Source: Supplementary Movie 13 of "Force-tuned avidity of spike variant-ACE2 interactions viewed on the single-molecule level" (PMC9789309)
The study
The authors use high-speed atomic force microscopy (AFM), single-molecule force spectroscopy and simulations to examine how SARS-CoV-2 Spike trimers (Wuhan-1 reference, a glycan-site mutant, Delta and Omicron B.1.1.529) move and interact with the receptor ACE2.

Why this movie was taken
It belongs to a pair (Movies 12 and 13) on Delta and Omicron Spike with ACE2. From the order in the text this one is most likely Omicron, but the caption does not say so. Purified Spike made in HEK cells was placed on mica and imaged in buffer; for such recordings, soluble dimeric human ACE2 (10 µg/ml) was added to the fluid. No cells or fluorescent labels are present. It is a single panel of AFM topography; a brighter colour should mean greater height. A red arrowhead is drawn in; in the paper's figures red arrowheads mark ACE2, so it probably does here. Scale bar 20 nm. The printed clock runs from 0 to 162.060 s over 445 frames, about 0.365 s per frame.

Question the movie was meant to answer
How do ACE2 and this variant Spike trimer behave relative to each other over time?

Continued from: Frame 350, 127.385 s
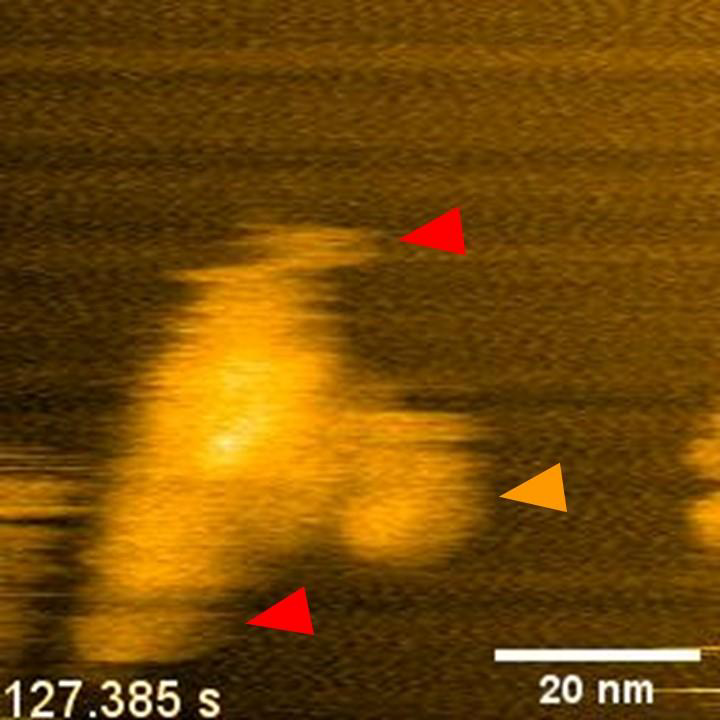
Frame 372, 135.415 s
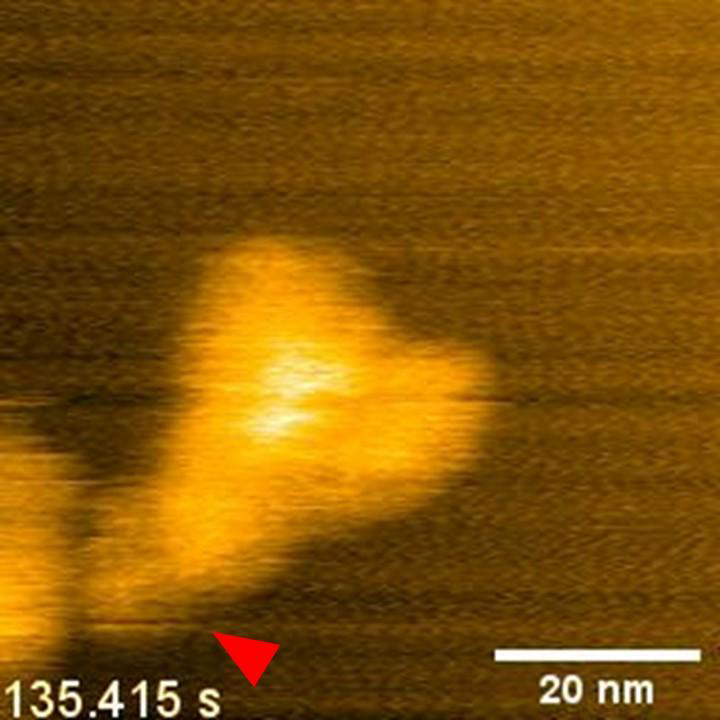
All three arms now show apparent loosening within six seconds, so reversible contact is not confined to one protomer. The upper arm's streaky tip is marked white at 128.480 s. The lower arm loses a piece to a free streak at 129.575 s, is blunt at 129.940 s, and is marked white again at 130.670, 132.495 and 133.590 s; each time an end-piece is back within one or two scans. At 131.400 s it points outward, touching the neighbouring protein, and it lies inward at 133.955 s and outward at 135.415 s, consistent with ACE2 pivoting widely between losses.

The side arm gives its clearest event here. At 131.400 s a small lobe hangs below it, joined only through broken scan lines, at a white arrowhead. By 131.765 s arm and lobe have largely merged, marked orange, and they form one rounded unit at 132.860 s. A streaky piece separates once more at 133.225 s and has rejoined by 133.590 s; by 135.415 s the arm is a broad wedge against the core. ACE2 probably moved on a partly broken RBD contact and then settled, although a hinging RBD would look similar. The core stays whole through all of this.

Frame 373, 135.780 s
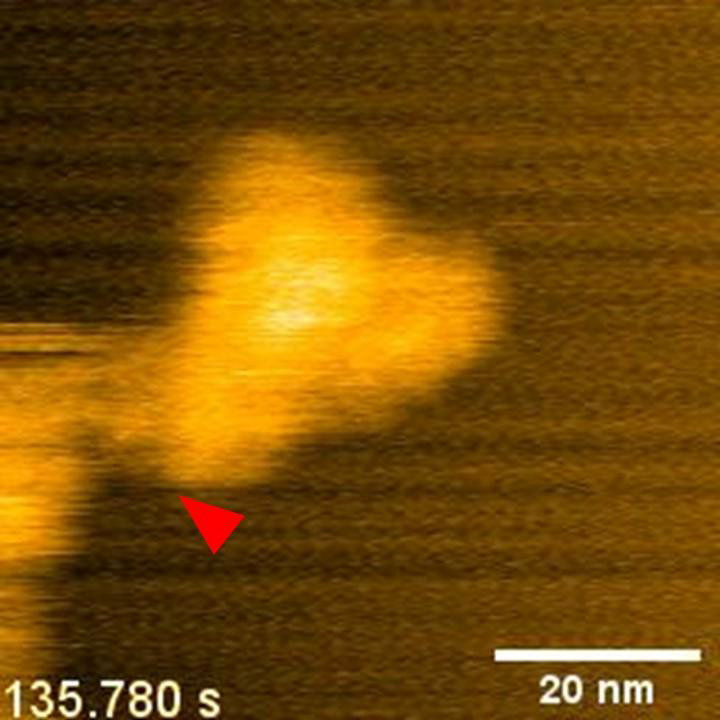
The lower arm's probable ACE2 swings around the knob within one scan and meets the neighbouring protein, so the joint allows wide movement in about 0.4 s or less. At 135.415 s the paler piece pointed outward beyond the knob, reaching about 28 nm from the core peak, with a narrow dark gap to the neighbour. At 135.780 s the arm ends bluntly about 21 nm from the core, and pale, streaky material runs from its outer flank across that gap. ACE2 probably pivoted on the RBD, but the RBD itself may have turned, or ACE2 may have left the tip while neighbouring protein filled the gap. The red arrowhead at the blunt tip does not settle this.

The side arm stays a broad wedge against the core, so its partner, if bound, has stayed settled. The core and upper arm are essentially unchanged. Spike and neighbour shift together by about 10 nm, again field displacement rather than travel.

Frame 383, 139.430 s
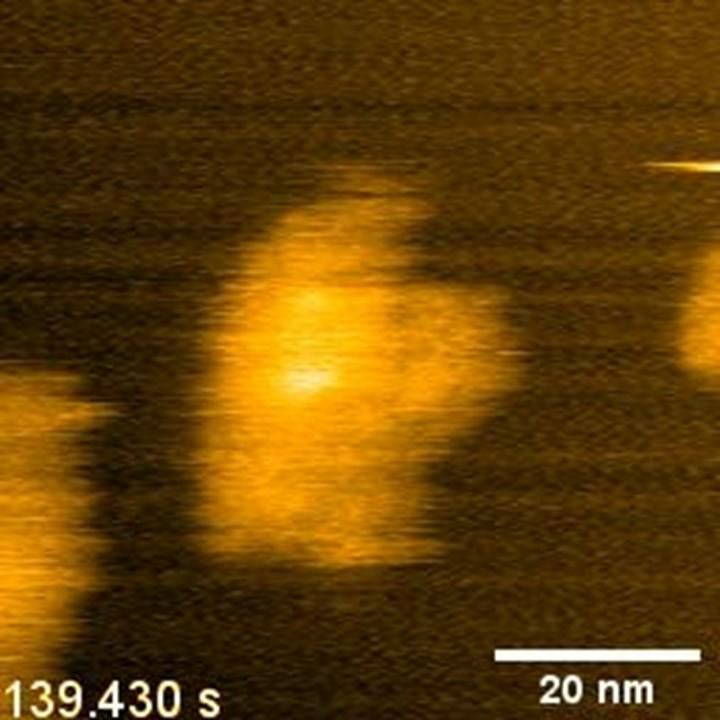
The lower arm's probable ACE2 swings from the neighbour-facing side of the knob to its inner side, then folds back against the arm, so the contact with the neighbouring protein was brief. By 136.510 s the link to the neighbour is gone and pale material lies along the arm's inner edge. At 136.875 and 137.605 s it hooks out beneath the taller knob, reaching about 25 nm from the core peak, with streaks at its free end. ACE2 probably pivoted on the RBD, although the earlier link could have been neighbouring protein.

By 138.335 s the height step has disappeared: knob and end-piece form one broad lobe, still about 22 nm wide but shorter at 139.430 s. The RBD may have turned or settled lower with ACE2 packed beside it; ACE2 loss alone would not explain the width.

The upper arm, marked at its pale tip at 137.605 s, bends toward the side arm and turns ragged by 139.430 s, consistent with a mobile RBD or ACE2. The core stays whole.

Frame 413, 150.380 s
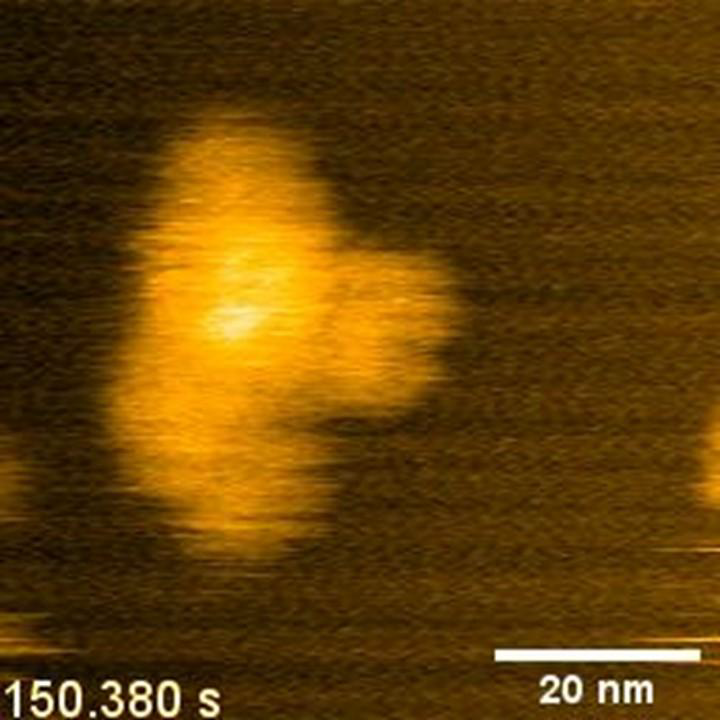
The lower arm's probable ACE2 swings from one side of the knob to the other and back, with one brief apparent loss on the way. The height step lost at 139.430 s re-forms: at 143.445 and 144.905 s a paler piece lies under the knob on the side facing the side arm, so the flattened state was temporary. At 145.635 s the arm is slim and only a streak lies free beyond its tip, marked white; by 146.000 s the inner piece is back, marked orange. At 148.555 s that inner piece is absent and a paler piece, marked red, projects about 24 nm from the core peak on the opposite side, nearly touching the neighbouring protein. By 150.380 s pale material is back on the inner side.

Loss and gain on opposite flanks favours one pivoting partner. However, streaks reached from the neighbour toward the arm between 145.6 and 146.8 s, so ACE2 or other protein could have come from there, and a turning RBD also fits.

At 148.555 s the side arm also swings down on a narrow neck, with a wide cleft between it and the lower arm, again giving no sign of an ACE2 bridge. It then draws in. The upper arm firms into a rounded lobe, and the core stays whole.

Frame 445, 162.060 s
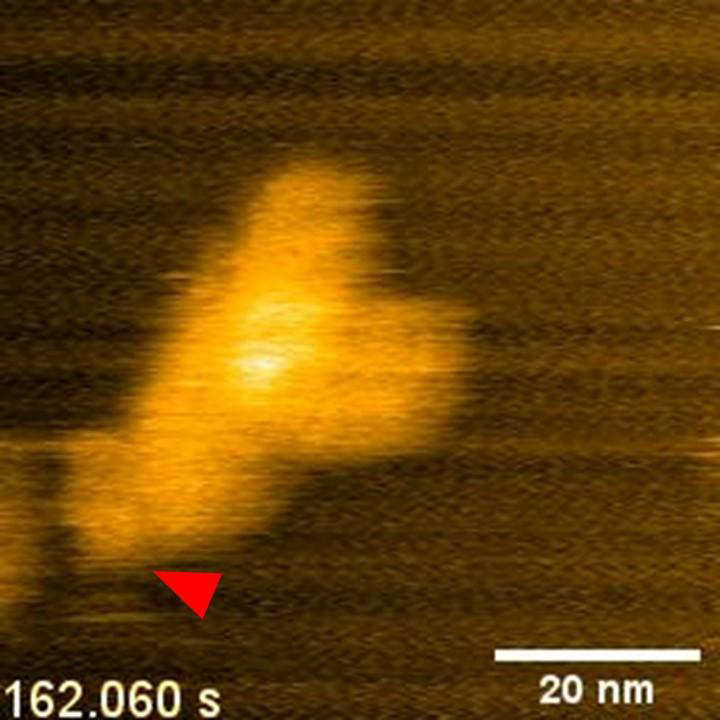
The lower arm's probable ACE2 goes through another burst of loosening and recapture. Its outer piece breaks into streaks at 151.110 and 151.475 s; at 152.205 s the arm reaches toward the neighbouring protein through a pale strand while a fragment lies free across a dark gap. Further white marks come at 152.935, 153.665, 157.315, 157.680 and 158.775 s, and after each break or pair of breaks an orange-marked end-piece is back in the next scan. Between them the piece hooks from the arm's inner side, lies beneath the knob at 156.220 s and in line at 158.045 s, then ends swung toward the neighbour with a gap of a few nanometres. ACE2 pivoting on the RBD, with brief release or exchange, probably explains this; a turning RBD still fits.

The side arm packs against a shortened upper arm at 154.395 s, and both separate by 158.045 s. At 155.125 s a ragged, fast-moving protein reaches the upper arm's tip for one scan and is gone by 155.490 s, a passing contact. The upper tip is marked white at 159.505 s.

Over 162 s the trimer keeps its core and three arms. The recording therefore favours flexible, intermittent ACE2 contact without visible Spike disassembly, although partner identity, true dissociation and any two-arm bridge remain unresolved.

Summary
Spike's RBDs bind ACE2 only when raised on flexible S1 hinges, as known from structural work. Here, one trimer kept a tall core and three arms from 0 to 162 s, while its arms swung over seconds and its probable ACE2 moved at their tips. Loosening was frequent, not rare: the authors' white arrowheads, which sit mostly on streaky or detached tip pieces, appear about 41 times on the lower arm, 13 on the side arm and 6 on the upper arm. About four in five are followed in the next scan by an orange mark on the same arm, usually with the piece back. The events come in bursts (4–33, 57–101, 120–134 and 146–160 s), separated by quieter stretches; from 101.5 to 119.4 s the lower arm's end-piece pivoted about a taller knob without any marked loss. A neighbouring protein also touched this arm and parted at 38–42 s, so some apparent rejoining involved that protein. Arms closed against each other at about 20, 71 and 154 s but always reopened. Thermal motion about RBD and S1 hinges probably drives this, with mica and tip as contributors. No S1 shedding or core break-up was visible.

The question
Partly answered. The trimer stays whole while its probable ACE2 partner pivots and repeatedly looks loose, then attached, on all three arms. The step at 103.295 s best shows an attached partner; 33.945 and 124.830 s best show a bare arm; 21.170–21.535 and 131.400–131.765 s show loss and return on the side arm. Whether these are true dissociations is doubtful. Pulling experiments by overlapping authors put Omicron Spike unbinding at about 4 × 10⁻⁶ per second (PMC13528683), far slower than losses every few seconds. Motion faster than the scan on a held contact, disturbance by the tip, or a mobile RBD are likelier for many of them. Three limits remain: ACE2 is identified only by shape and arrowheads, the arrowhead meanings are inferred, and neighbouring protein can mimic binding. One trimer gives no reliable rates, and the variant is inferred. The companion recording, Movie 12, carries fewer white marks (about 11 in 132 s), but one trimer each cannot set Omicron apart from Delta.

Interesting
First, the lower arm loosens about three times as often as the side arm. Omicron Spike prefers one RBD up, before and after ACE2 binding (PMC9399999), so this arm may be the one most often occupied; local mica contact or the crowded neighbour could also favour it. Confidence is low; compare many trimers, and Spike without ACE2 or with RBDs locked down.

Second, the end-piece can cross from one side of the knob to another within a scan or a few seconds. A loose RBD–S1 joint or flexibility within ACE2 could let Spike search for receptors at many angles. Spike arms also sweep arcs around a steadier core in Movie 14, where no ACE2 marks are drawn, so arm motion alone may need no ACE2. The motion is fairly certain, its source is not; test with height-tagged ACE2, monomeric ACE2 and simulations matched to the images.

Third, the partner is usually back in the next scan, about 0.4 s later. That is quick for a new molecule from solution and suggests the same ACE2 never went far: residual contact, the second ACE2 subunit or confinement on mica could hold it. Confidence is moderate for the return, low for the cause; compare monomer with dimer, vary ACE2 concentration and tip force, and wash out free ACE2 during imaging.

